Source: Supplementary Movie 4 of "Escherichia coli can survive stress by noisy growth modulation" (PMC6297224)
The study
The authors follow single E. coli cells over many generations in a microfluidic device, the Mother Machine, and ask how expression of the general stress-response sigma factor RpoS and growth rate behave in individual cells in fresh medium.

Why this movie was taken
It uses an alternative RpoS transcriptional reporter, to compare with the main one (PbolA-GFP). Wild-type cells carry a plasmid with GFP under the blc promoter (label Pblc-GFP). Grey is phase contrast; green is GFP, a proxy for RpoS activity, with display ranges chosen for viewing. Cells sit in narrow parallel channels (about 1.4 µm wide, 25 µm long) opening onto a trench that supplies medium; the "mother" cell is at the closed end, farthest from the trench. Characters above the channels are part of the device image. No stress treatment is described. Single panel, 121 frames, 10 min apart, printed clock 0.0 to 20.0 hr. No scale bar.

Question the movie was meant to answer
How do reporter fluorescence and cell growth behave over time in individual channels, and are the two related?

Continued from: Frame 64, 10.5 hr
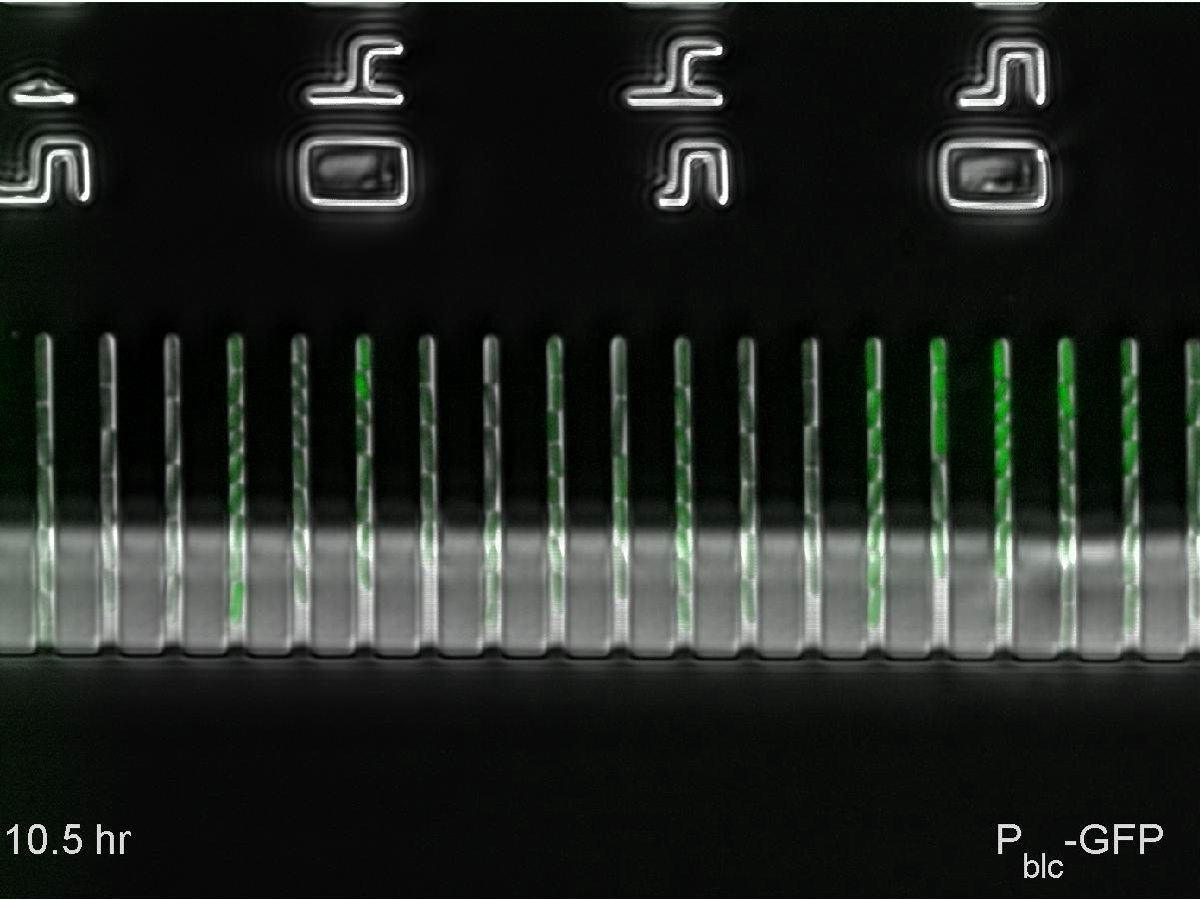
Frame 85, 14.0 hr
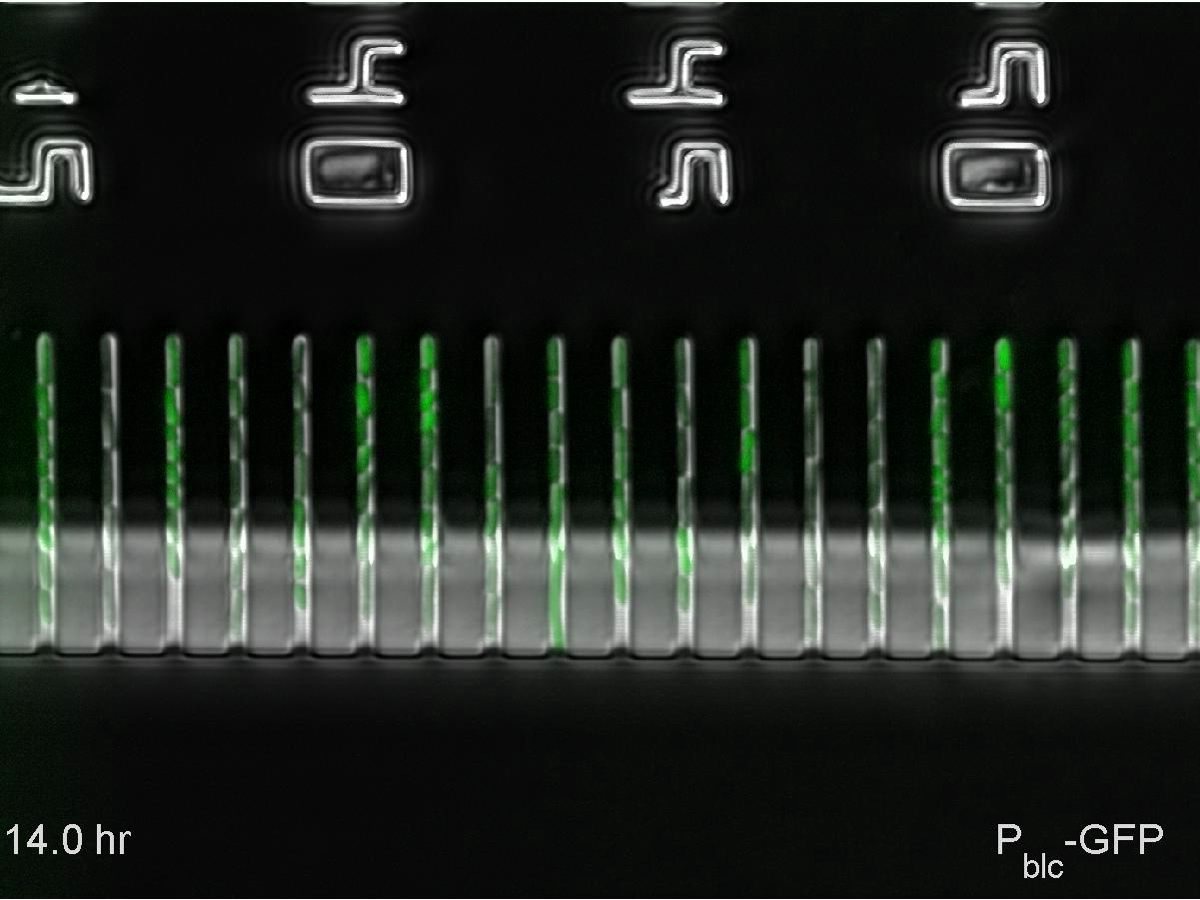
RpoS activity has turned over again, and the long-bright lineage before "50" is easing out of its high state. The mother's Pblc-GFP has fallen by about a quarter, and her few long bright cells have divided into a moderately bright lineage of short cells as growth rose from about 5% to 9% per 10 minutes. Synthesis must continue, since the lineage has lengthened more than fourfold since 10.5 hr while losing so little GFP. One flanking lineage is now dim. On the other side, under "50", the mother stayed bright throughout and has become brighter while most descendants faded, so she kept strong synthesis. She last divided near 12 hr and has since lengthened only from about 2 to 2.8 µm.

New activity has appeared just past "40", three channels before it, and just past "45". In the last of these, the brightest cell has moved from near the closed end toward the trench while the mother is dimmer. Growth above that cell pushed it outward by only about 13% per 10 minutes, so moderately bright relatives also grow slowly. GFP can therefore leave a lineage by displacement as well as dilution.

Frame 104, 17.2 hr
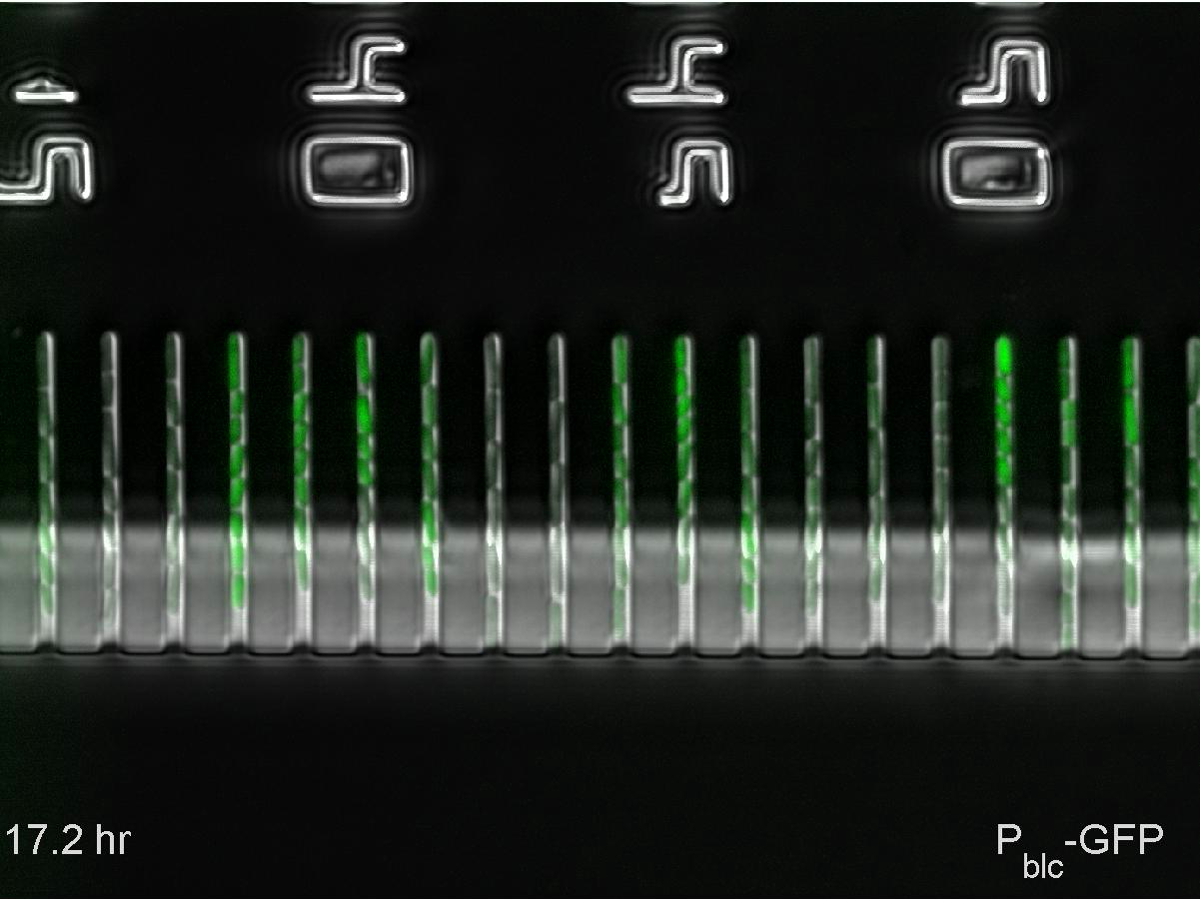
RpoS activity has turned over again, with pulses ending in some lineages and starting in others under the same flow. The lineage before "50", still moderately Pblc-GFP-rich at 14.0 hr, is now dim and growing at about 25% per 10 minutes, like any dim lineage, so its long slow, bright episode was reversible. It has lengthened nearly 30-fold in 3.2 hours, enough to clear old GFP. The lineage three channels before "40" has also gone dark. Two neighbours nearer "40" and the mother under "45" have switched on; under "45", growth had fallen from above 20% to about 12% per 10 minutes by 14.5 hr, as GFP began to rise.

The mother under "50" is brighter still, and bright short cells now extend several cells below her. She has kept up synthesis without a further division, at about 3 µm. Over the last 40 minutes the bright stretch lengthened by only about 12%, roughly 3% per 10 minutes, among the slowest growth in the movie.

Just past "40" and "45", the mothers have faded while brighter relatives move outward, as expected when a pulse ends at the closed end.

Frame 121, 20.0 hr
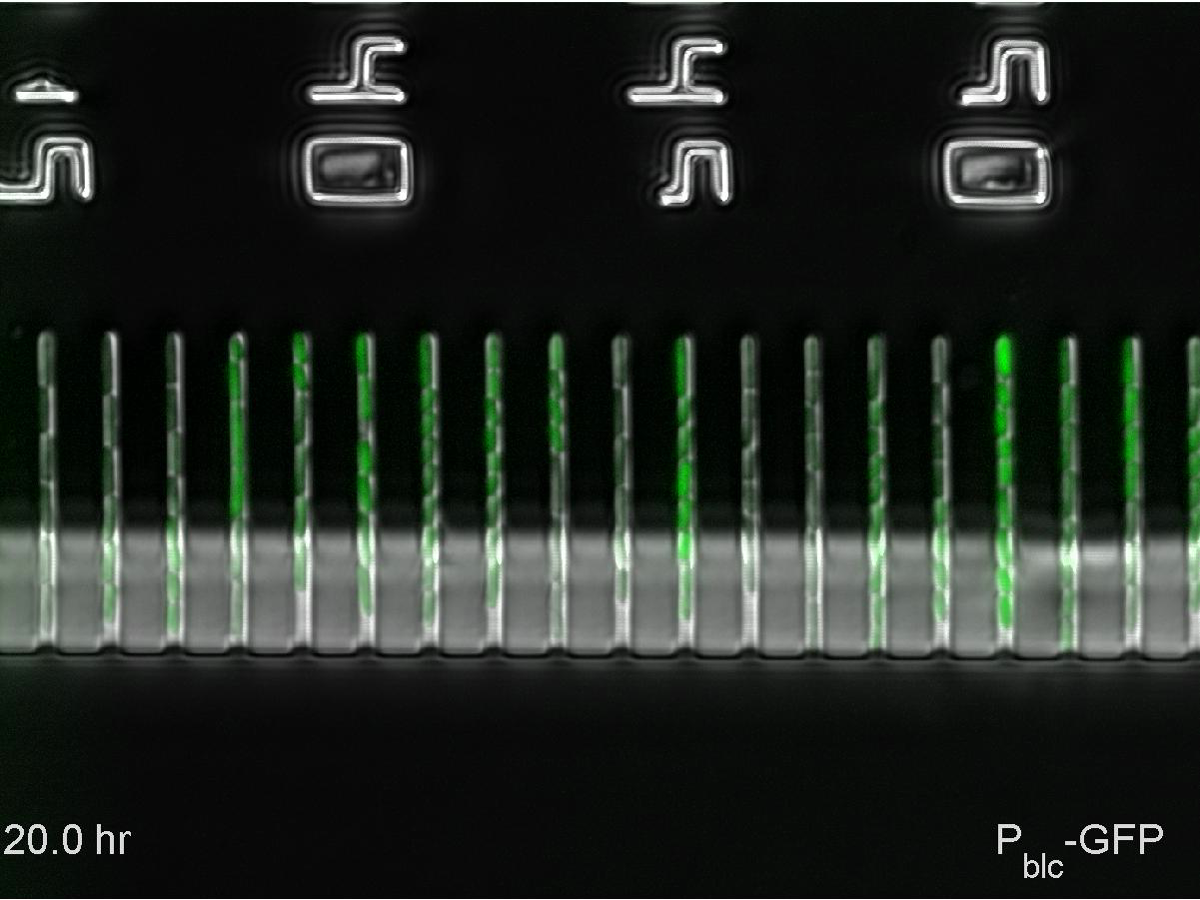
RpoS activity is still turning over at the end, and rises are caught as they happen. Between "40" and "45", two lineages that were dark at 17.2 hr now carry Pblc-GFP. In the one farther from "40", the mother and nearest descendants stayed dim until roughly half an hour ago, then brightened steadily, which requires new synthesis outpacing dilution. Its growth had already eased from about 25% to 18% per 10 minutes and is now near 10%. In the one nearer "40", growth had dropped to about 16% by 18.2 hr, before GFP began to rise near 18.5 hr. Visible slowing thus slightly precedes visible GFP, although GFP maturation hides the earliest promoter activity. Their neighbour before "45" and the lineage just past "45" have gone dim.

Under "50", the mother remains brightest and her bright descendants nearly reach the mouth. That stretch lengthened about 25% over the last 40 minutes, mostly in the cells farther out; the mother herself barely lengthened.

Two channels before "40", a bright cell has elongated from about 3.6 µm at 18.3 hr to over 9 µm without a visible division, gaining about 10% per 10 minutes while the cells above it barely grow. High GFP therefore does not always mean short cells. Division there is probably blocked, perhaps by an unrelated stress.

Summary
Each E. coli mother grows and divides at the closed end, and her growth pushes descendants toward the trench. Pblc-GFP in a cell reflects RpoS-dependent synthesis against dilution by growth; inheritance carries it into daughters, and washout removes them. At 0.0 hr a few lineages were already bright among mostly dim ones. Others switched on from 0.7 hr, and pulses lasting from an hour or two to many hours continued through 20.0 hr. Because neighbours shared medium but changed at different times, the cause is probably internal fluctuation in RpoS.

Under "50", the lineage grew fast until about 8 hr, then slowed to about 5% per 10 minutes by 10 hr while mother and descendants brightened together. The mother stayed bright to the end. Before "50", a mother bright from the start nearly stopped growing around 7-9 hr, then recovered; by 17.2 hr her lineage was dim and fast.

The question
Yes: fluorescence and growth are strongly and inversely related. The dimmest lineages lengthened by about 24% per 10 minutes (doubling in about 32 minutes), the brightest by about 5% (over two hours). GFP and growth within a channel correlate at about -0.85, whereas GFP in one channel and growth in another do not correlate, so a shared change in medium cannot explain the link. The companion movies with two other RpoS reporters show the same relation. It is graded: moderately bright cells grow at intermediate rates.

Averaged over 23 onsets, inferred GFP synthesis rose about fivefold and growth fell from about 24% to 13%, both starting within 10-20 minutes of each other; GFP level lags growth by about half an hour because it accumulates. GFP rises several times faster than the dim-cell synthesis rate would allow even with no dilution, so slow growth alone does not produce the pulses, though it amplifies them. Models of a stable protein that inhibits growth describe this as positive feedback [PMC12151482]. GFP maturation delay could hide RpoS acting first, so the movie does not settle cause.

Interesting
First, some mothers almost stop. Under "50", the mother last divided near 12 hr, lengthened only from about 2 to 3.4 µm in the next 8 hours, and barely at all in the last four; the mother under "40" took about 10 hours over one division cycle. The recovery before "50" favours a reversible, near-dormant and perhaps stress-tolerant state over damage. Applying and removing a stress would test tolerance and recovery. In batch exponential culture, a snapshot of about 11,500 cells found no cell with stationary-phase RpoS levels [PMC4873973], so how high these pulses reach in absolute terms is worth measuring.

Second, a bright cell two channels before "40" elongated more than 2.5-fold in 100 minutes by 20.0 hr. Division may be blocked, perhaps by the SOS response to DNA damage. I am fairly sure of the elongation, though a faint septum could be missed. An SOS reporter and a sulA mutant would test this.

Third, relatives often differ sharply: at 7.7 hr the mother before "50" is bright beside dim descendants. Old-pole inheritance, her position at the closed end or chance could explain it. The contrast is clear, but a bias toward mothers is not, since by 14.0 hr some lineages are brightest farther out. Tracking sister pairs by pole age and position would separate these.

